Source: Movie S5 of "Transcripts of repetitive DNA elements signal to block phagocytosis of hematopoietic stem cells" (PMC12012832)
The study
The authors film macrophages and hematopoietic stem and progenitor cells (HSPCs) in living, anaesthetised zebrafish embryos, and test which signals on or in the HSPCs influence how macrophages treat them. A macrophage may leave an HSPC alone, contact it and take a little of its material, or engulf it whole.

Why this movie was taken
It shows the caudal hematopoietic tissue (CHT) of an embryo treated with iTlr3 (CU-CPT4a), a drug that blocks the double-stranded RNA sensor Tlr3. Companion movies show control and Tlr3 morpholino embryos. By the methods, the drug (50 µM) is added at 48 hours post-fertilization for 24 hours, and embryos are imaged at about 3 days. Blue: Mpeg (macrophages). Red: Runx1 (HSPCs), probably the runx1+23:mCherry; mpeg1:BFP line, though the caption does not say. White or yellow areas are not explained. Single panel; 200 frames; the printed clock runs from 0:00:00 to 0:07:39.7 (about 2.3 s per frame if read as h:min:s). Scale bar 100 µm.

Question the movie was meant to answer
How do macrophages and HSPCs behave towards each other in the CHT when Tlr3 is inhibited?

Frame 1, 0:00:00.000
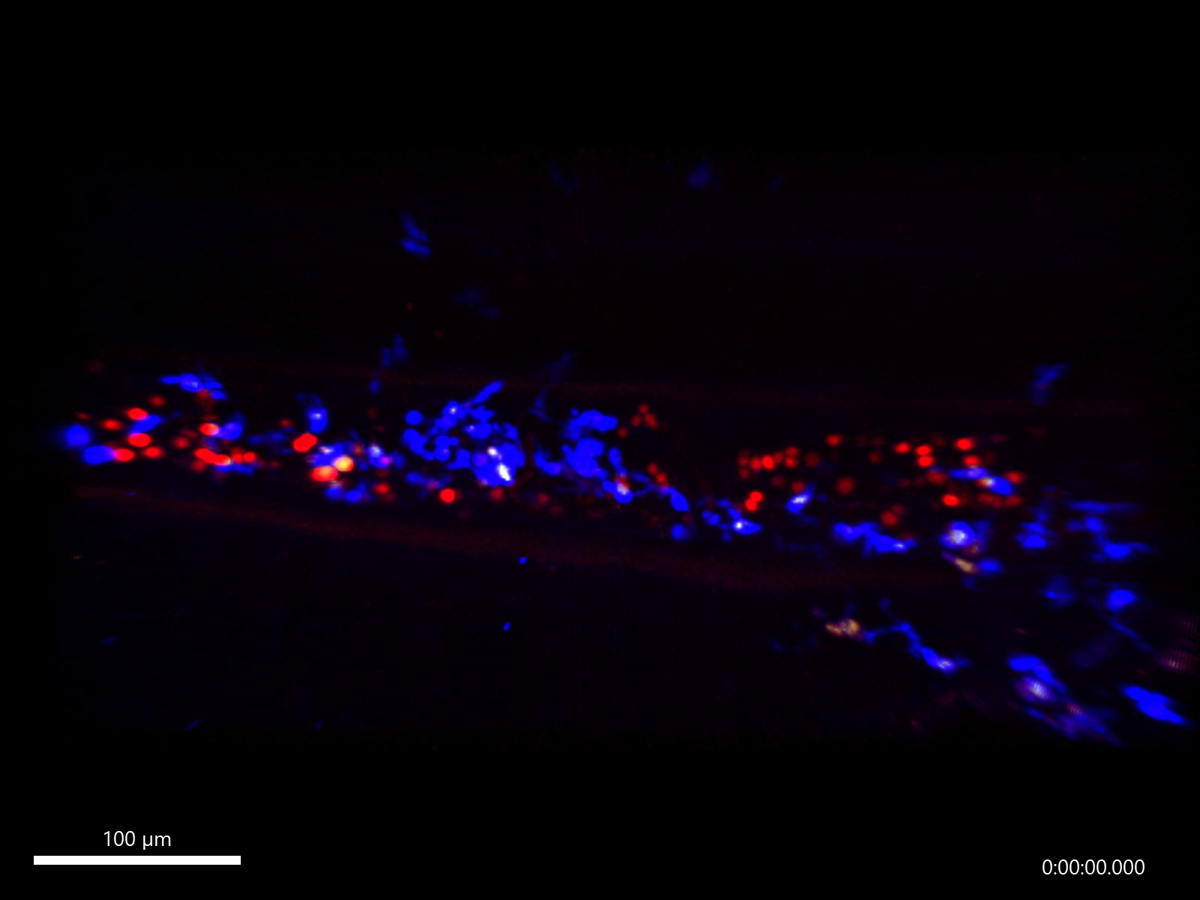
The caudal hematopoietic tissue is a temporary blood-forming niche in the embryonic tail, where HSPCs arriving in the blood lodge among endothelial and stromal cells and divide. In other zebrafish work, niche macrophages probe these newcomers: calreticulin on a stressed HSPC invites contact, after which the macrophage may take a little material and let go, or engulf the whole cell; some 20-30% of HSPCs are engaged at any time [PMC9524573]. Tlr3 senses double-stranded RNA, possibly including the embryo's own repeat transcripts. If that signal protects HSPCs, blocking it should tip macrophages toward engulfment, which this film can examine but not settle without its controls.

At the start, the niche is still well stocked after a presumed day of drug. About fifty compact, round Runx1 cells, some clustered, occupy the band, while Mpeg macrophages vary from rounded to elongated and branched. Macrophages crowd the middle stretch, where few HSPCs are visible, and others patrol tissue outside the band. Several macrophages abut HSPCs, and some carry pale patches. Those patches include a third, unexplained signal that plain Runx1 and Mpeg cells lack, so they may be autofluorescent or swallowed material and are not by themselves HSPC cargo. The mottled patches outside the niche are possibly autofluorescent pigment cells. One frame cannot separate contact, uptake and engulfment; cells moving together over time would help.

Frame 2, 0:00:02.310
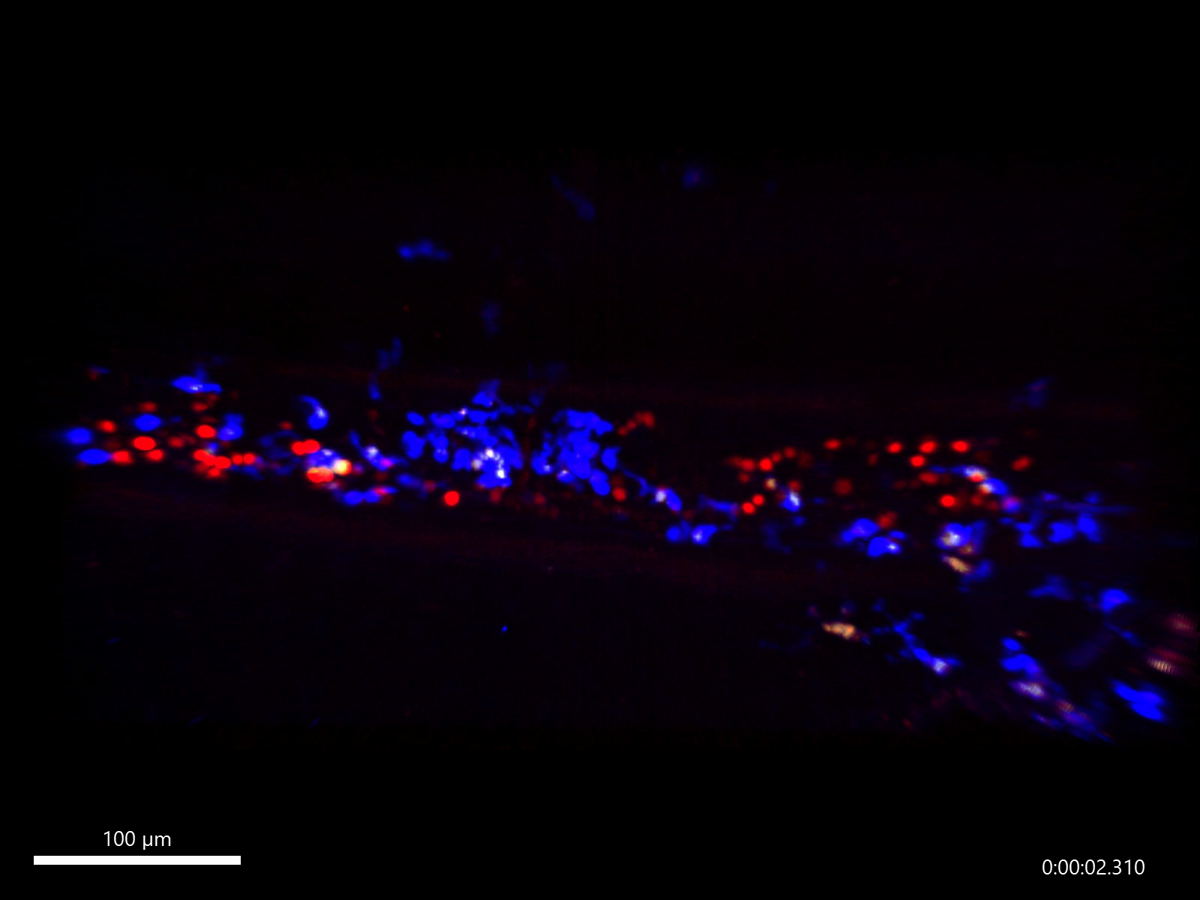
The macrophages are actively remodelling while the HSPCs largely hold their places, as expected of patrolling phagocytes among cells lodged in a niche. A macrophage above the band has swung from steep to flat, an elongated pair below the HSPCs has drawn into two compact bodies, and the branched cell outside the niche has thinned its long arm and put out short new ones. Shifts of around 10 µm are far too fast for crawling in 2.3 s, so the printed time cannot be the real interval between these two images, and the true interval is unknown.

Beside the HSPC cluster, one elongated macrophage now has Runx1 signal nestled between two overlapping patches, where there was one. That could be contact or early uptake, or an HSPC shifting in depth; no engulfment is established. A rounder macrophage keeps its pale patch, which slightly favours internal material of unknown origin. The mottled patches stay nearly fixed, consistent with pigment cells.

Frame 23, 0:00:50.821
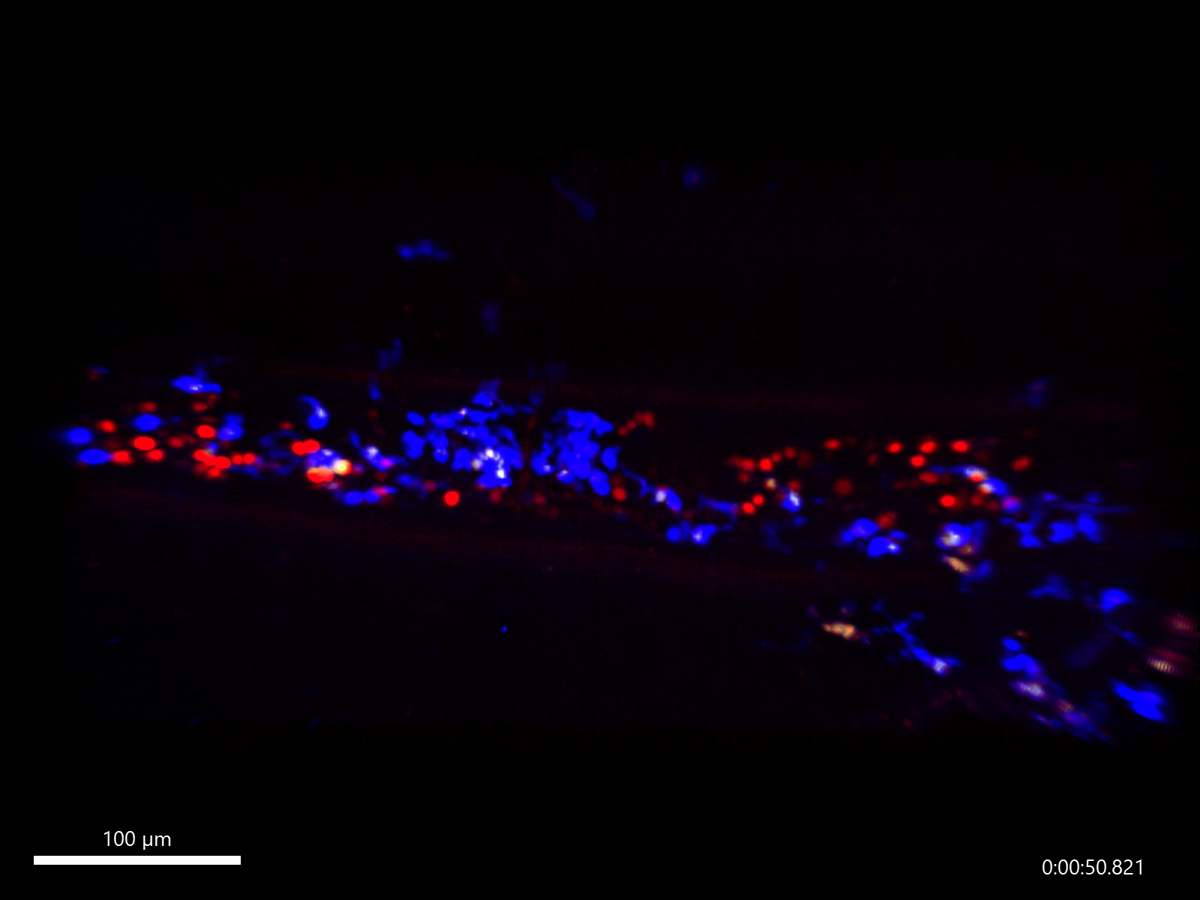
Neither macrophages nor HSPCs change over this interval: the crowded macrophages in mid-niche, the branched cell outside it and the lodged HSPCs keep exactly the same positions and outlines, with no uptake or release. Living branched macrophages would not hold every fine arm so perfectly still, and every frame of the hold matches the others, so this is one image shown repeatedly and not a period of quiet cells.

The Runx1 signal nestled in the elongated macrophage and the pale patch in the rounder one therefore look the same because nothing new was recorded. The hold cannot show retained cargo or sustained contact, nor the pace of engulfment, and it says nothing about Tlr3 inhibition. The change just before it, in contrast, was between two separately recorded images, so the macrophage rearrangement there remains usable evidence.

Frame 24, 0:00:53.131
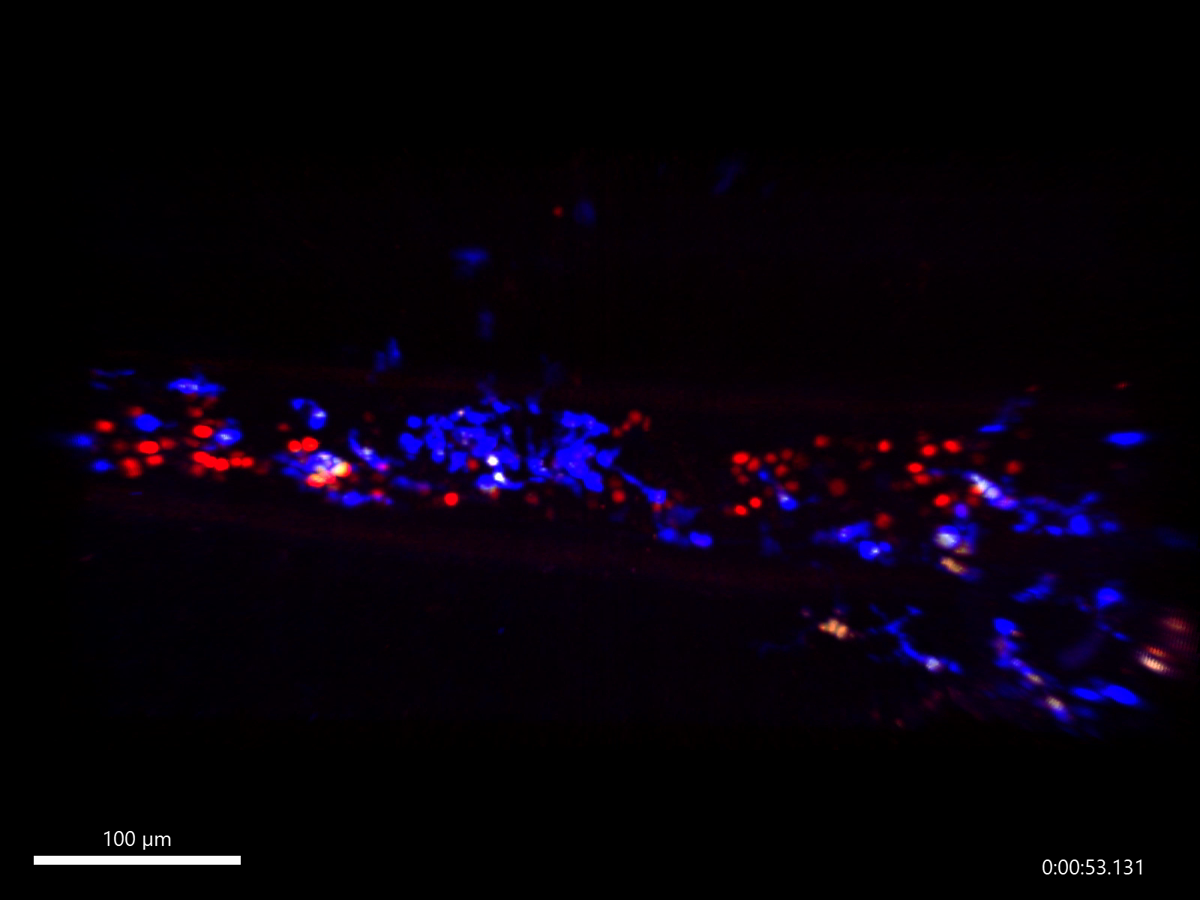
Macrophages are reshaping and moving among HSPCs that largely stay lodged. The elongated macrophages outside the niche spread into longer chains, the branched cell there keeps its overall form, and a compact macrophage appears beyond the HSPC field, having crawled or come up from another depth. HSPCs and pigment-like patches near the branched cells share a drift of only about 3 µm, so the macrophages' separate, larger movements are probably real. This abrupt change follows directly on a repeated image, so behaviour is sampled only at such jumps, at an unknown true interval.

The elongated macrophage's two mixed patches have drawn together, with a distinct Runx1 body still at its flank, which favours continuing contact over completed engulfment. In the opposite HSPC cluster, Mpeg signal now spreads more widely around Runx1 cells, some of which carry pale signal too, possibly early wrapping or overlap in depth. Neither shows completed uptake, so the effect of Tlr3 inhibition remains unresolved.

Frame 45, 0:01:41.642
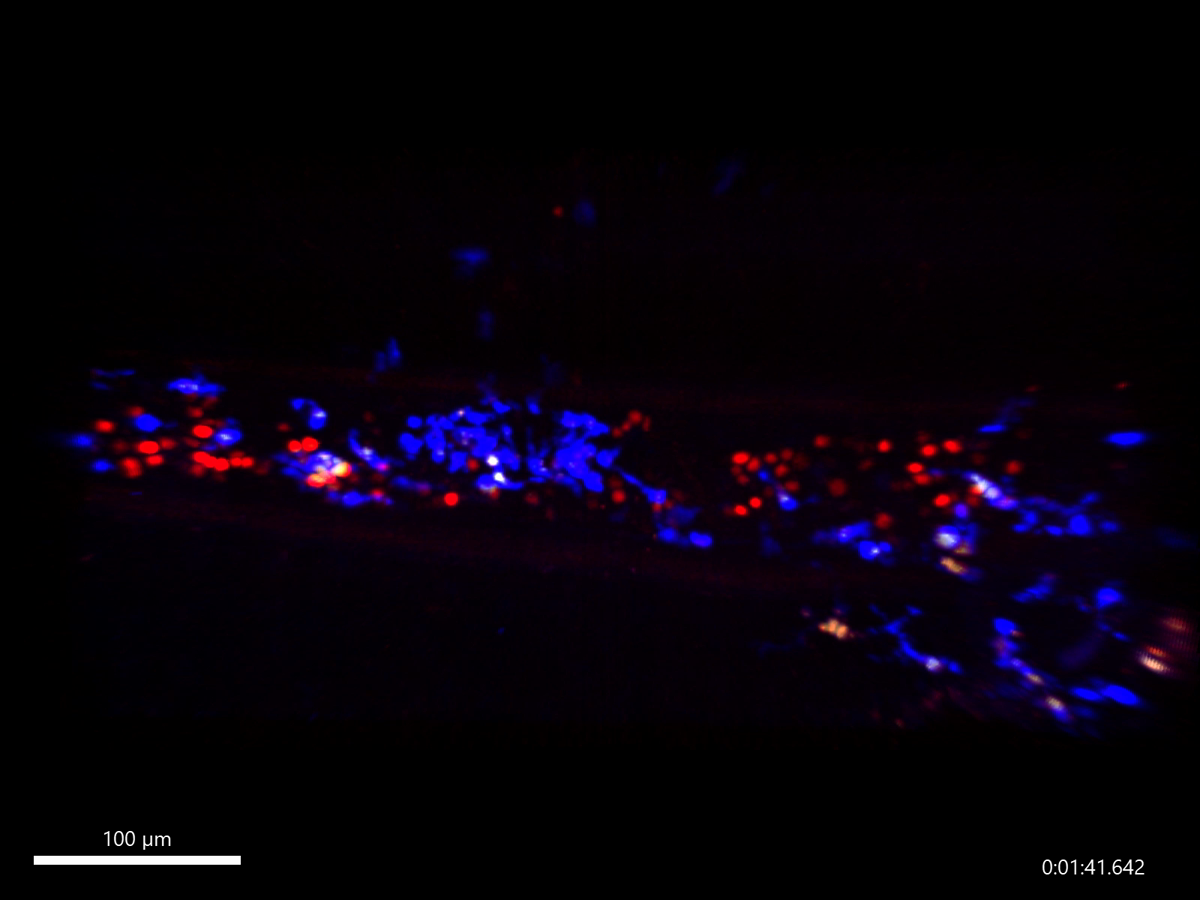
Neither macrophages nor HSPCs show any change here. The branched macrophages outside the niche keep even their finest arms, and no HSPC enters, leaves, divides or is taken up. Every frame of this hold again matches the others, so it is one repeated image rather than quiet cells.

The hold lasts as long as the previous one, 22 frames, and both follow an abrupt change. At that pace the film holds about eleven distinct time points. Macrophage behaviour must then be read only from the jumps, and a brief touch or nibble between them would be missed.

The Runx1 body beside the elongated macrophage and the Mpeg signal around the opposite HSPC cluster look the same, but this is not independent evidence of lasting contact or retained cargo. The interval adds nothing about Tlr3 inhibition.

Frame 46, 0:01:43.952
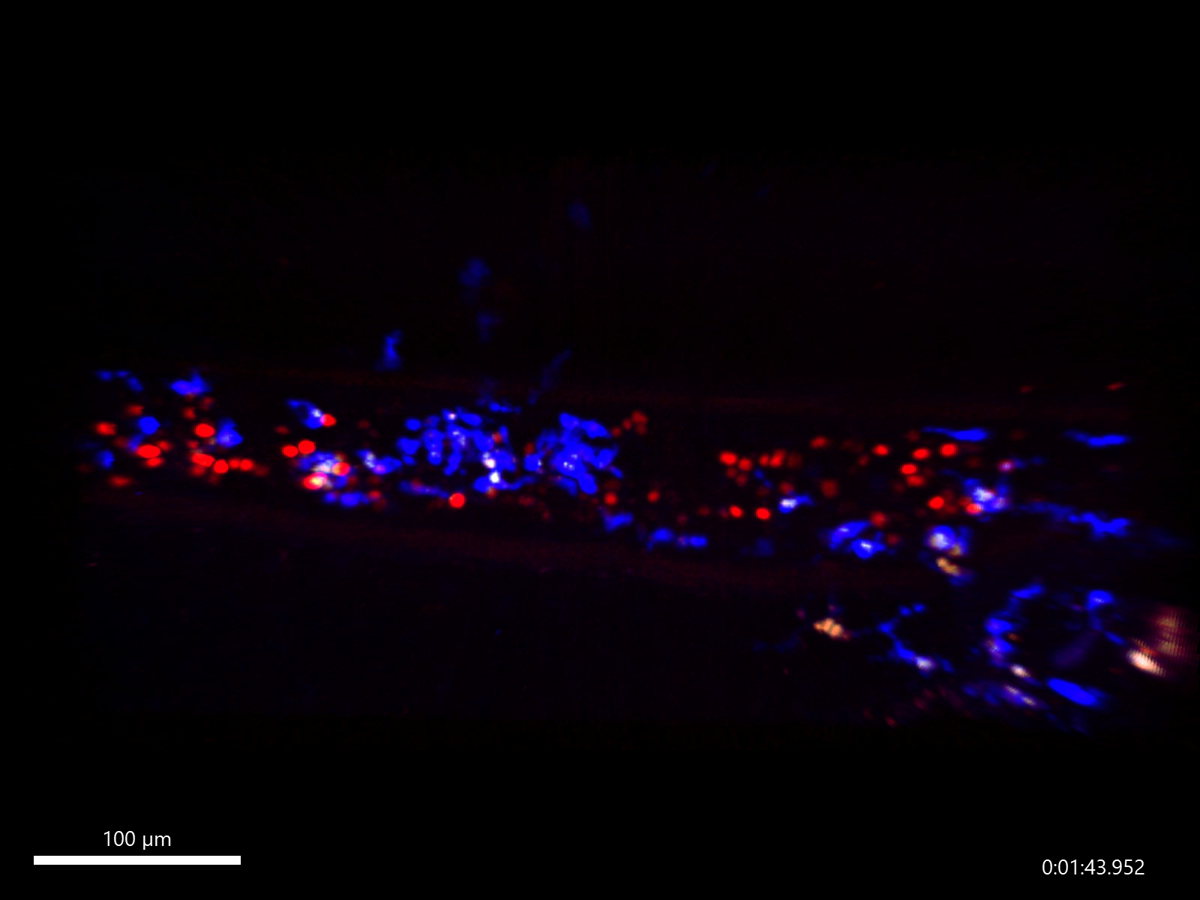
Macrophages have regrouped around HSPCs that mostly stay lodged. The crowded mid-niche macrophages have separated into two groups, and the strand leading out of the crowd is gone. Beside the HSPC cluster nearer the branched macrophages, two compact macrophages have stretched out with thin tails, as crawling cells do. This third jump came on the predicted schedule, supporting about eleven distinct time points, though their real spacing remains unknown.

The elongated macrophage with mixed signal has contracted into a compact body, with a bright Runx1 cell still at its edge. That fits continued or renewed contact, not completed engulfment. Just above it, where a plain Runx1 cell sat, there is now a smaller body with mixed Runx1 and Mpeg signal, a candidate for uptake, although replacement by another cell or overlap in depth would look similar. The rounder macrophage has kept its pale patch through another true time point, which modestly favours internal material, of unknown origin. Many HSPCs in this cluster have no macrophage beside them at this moment, but brief contacts between the sampled images would be missed.

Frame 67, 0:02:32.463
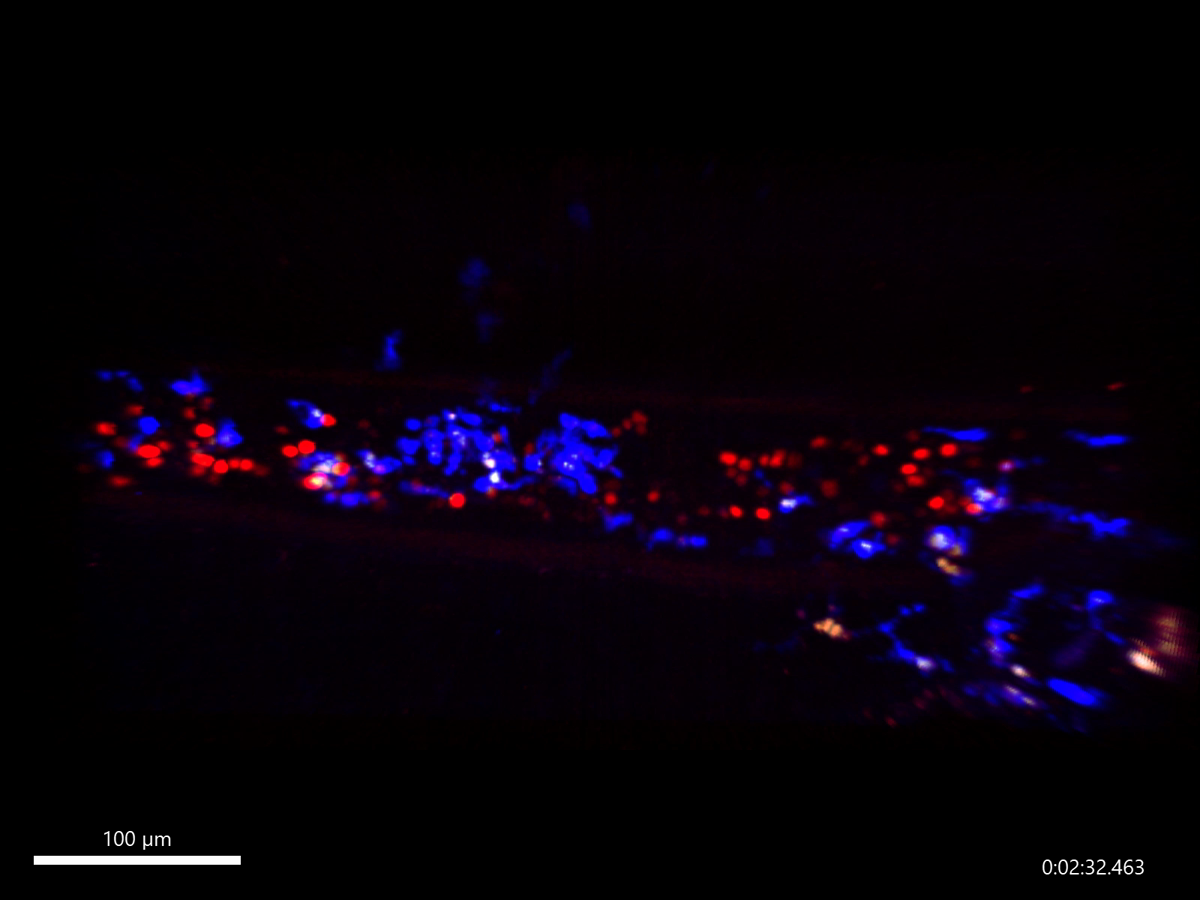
Macrophages and HSPCs show no change over this interval: the two mid-niche macrophage groups, the thin-tailed macrophages beside the HSPC cluster and the branched cells outside the niche all keep their outlines. No Runx1 cell drifts past in the caudal vessels either, although some HSPCs normally circulate at this age. This third hold, again about 49 s on the clock, is one repeated image, so it says nothing about how long macrophages stay on HSPCs.

The small body with mixed Runx1 and Mpeg signal therefore remains only a candidate for uptake, with no new evidence that it holds cargo, and the stillness carries no information about engulfment under Tlr3 inhibition.

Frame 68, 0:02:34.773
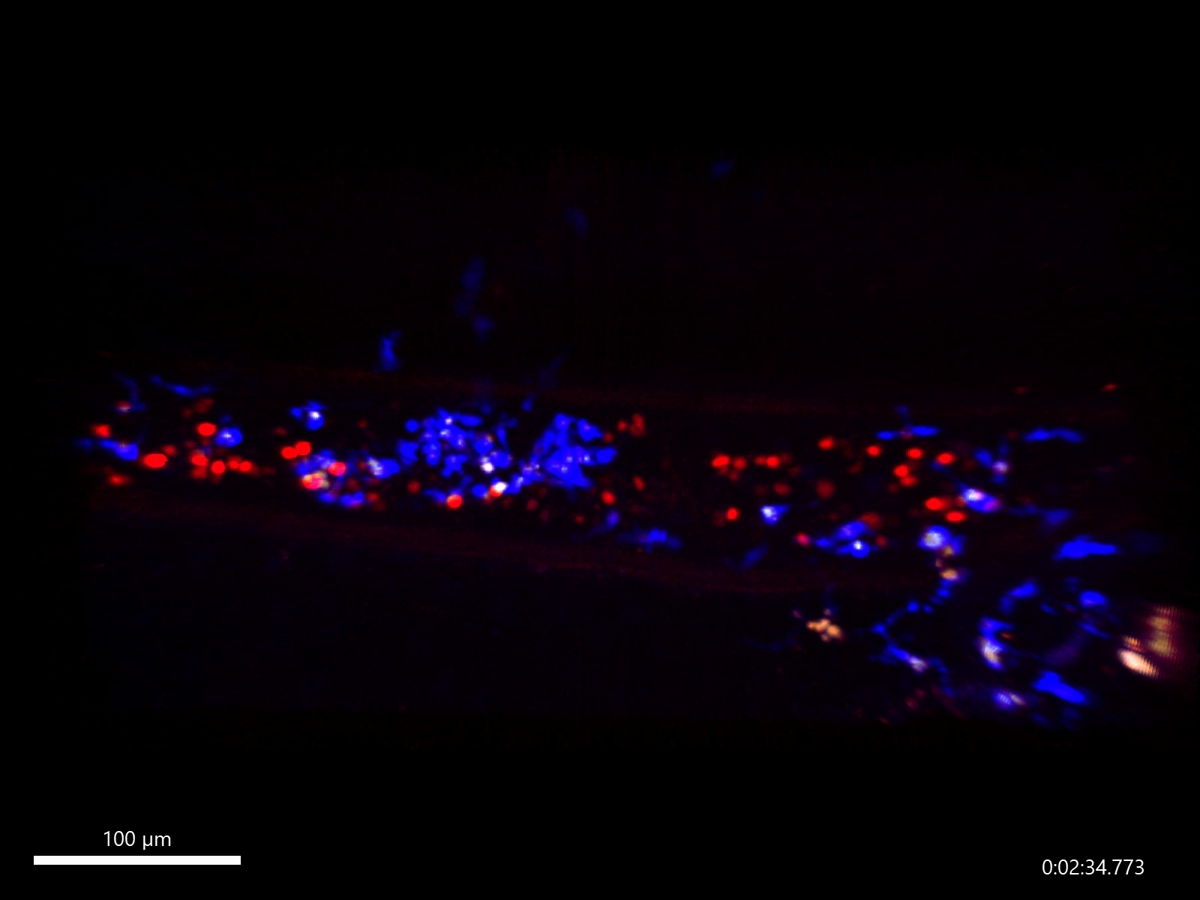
Macrophages keep reshaping and moving among lodged HSPCs, and one contact may be ending without engulfment. The macrophage with mixed signal, compact at the last jump, is now a smooth oval, and a bright Runx1 cell lies about 7 µm farther from where one touched its edge, beside another HSPC. If it is the same cell, it has been released intact. The macrophage still holds one pale and one Runx1-rich patch, consistent with material from an earlier meal or a nibble, though no transfer was seen and overlap in depth remains possible.

The small mixed body above it has also persisted, with Mpeg signal now spread around it, which keeps it an uptake candidate. Nearby, a stretched macrophage has a Runx1 body newly at its tip, a possible new contact. At the lower edge of the mid-niche crowd, a pale-loaded macrophage now overlaps part of a bright Runx1 body, another new contact. Outside the niche, a beaded Mpeg arm now runs from the branched macrophage to the pigment-like patch, either one cell's extension or two macrophages meeting.

This fourth on-schedule jump again shows sparse sampling. Contact under Tlr3 inhibition may not always end in engulfment, but one case gives no rate.

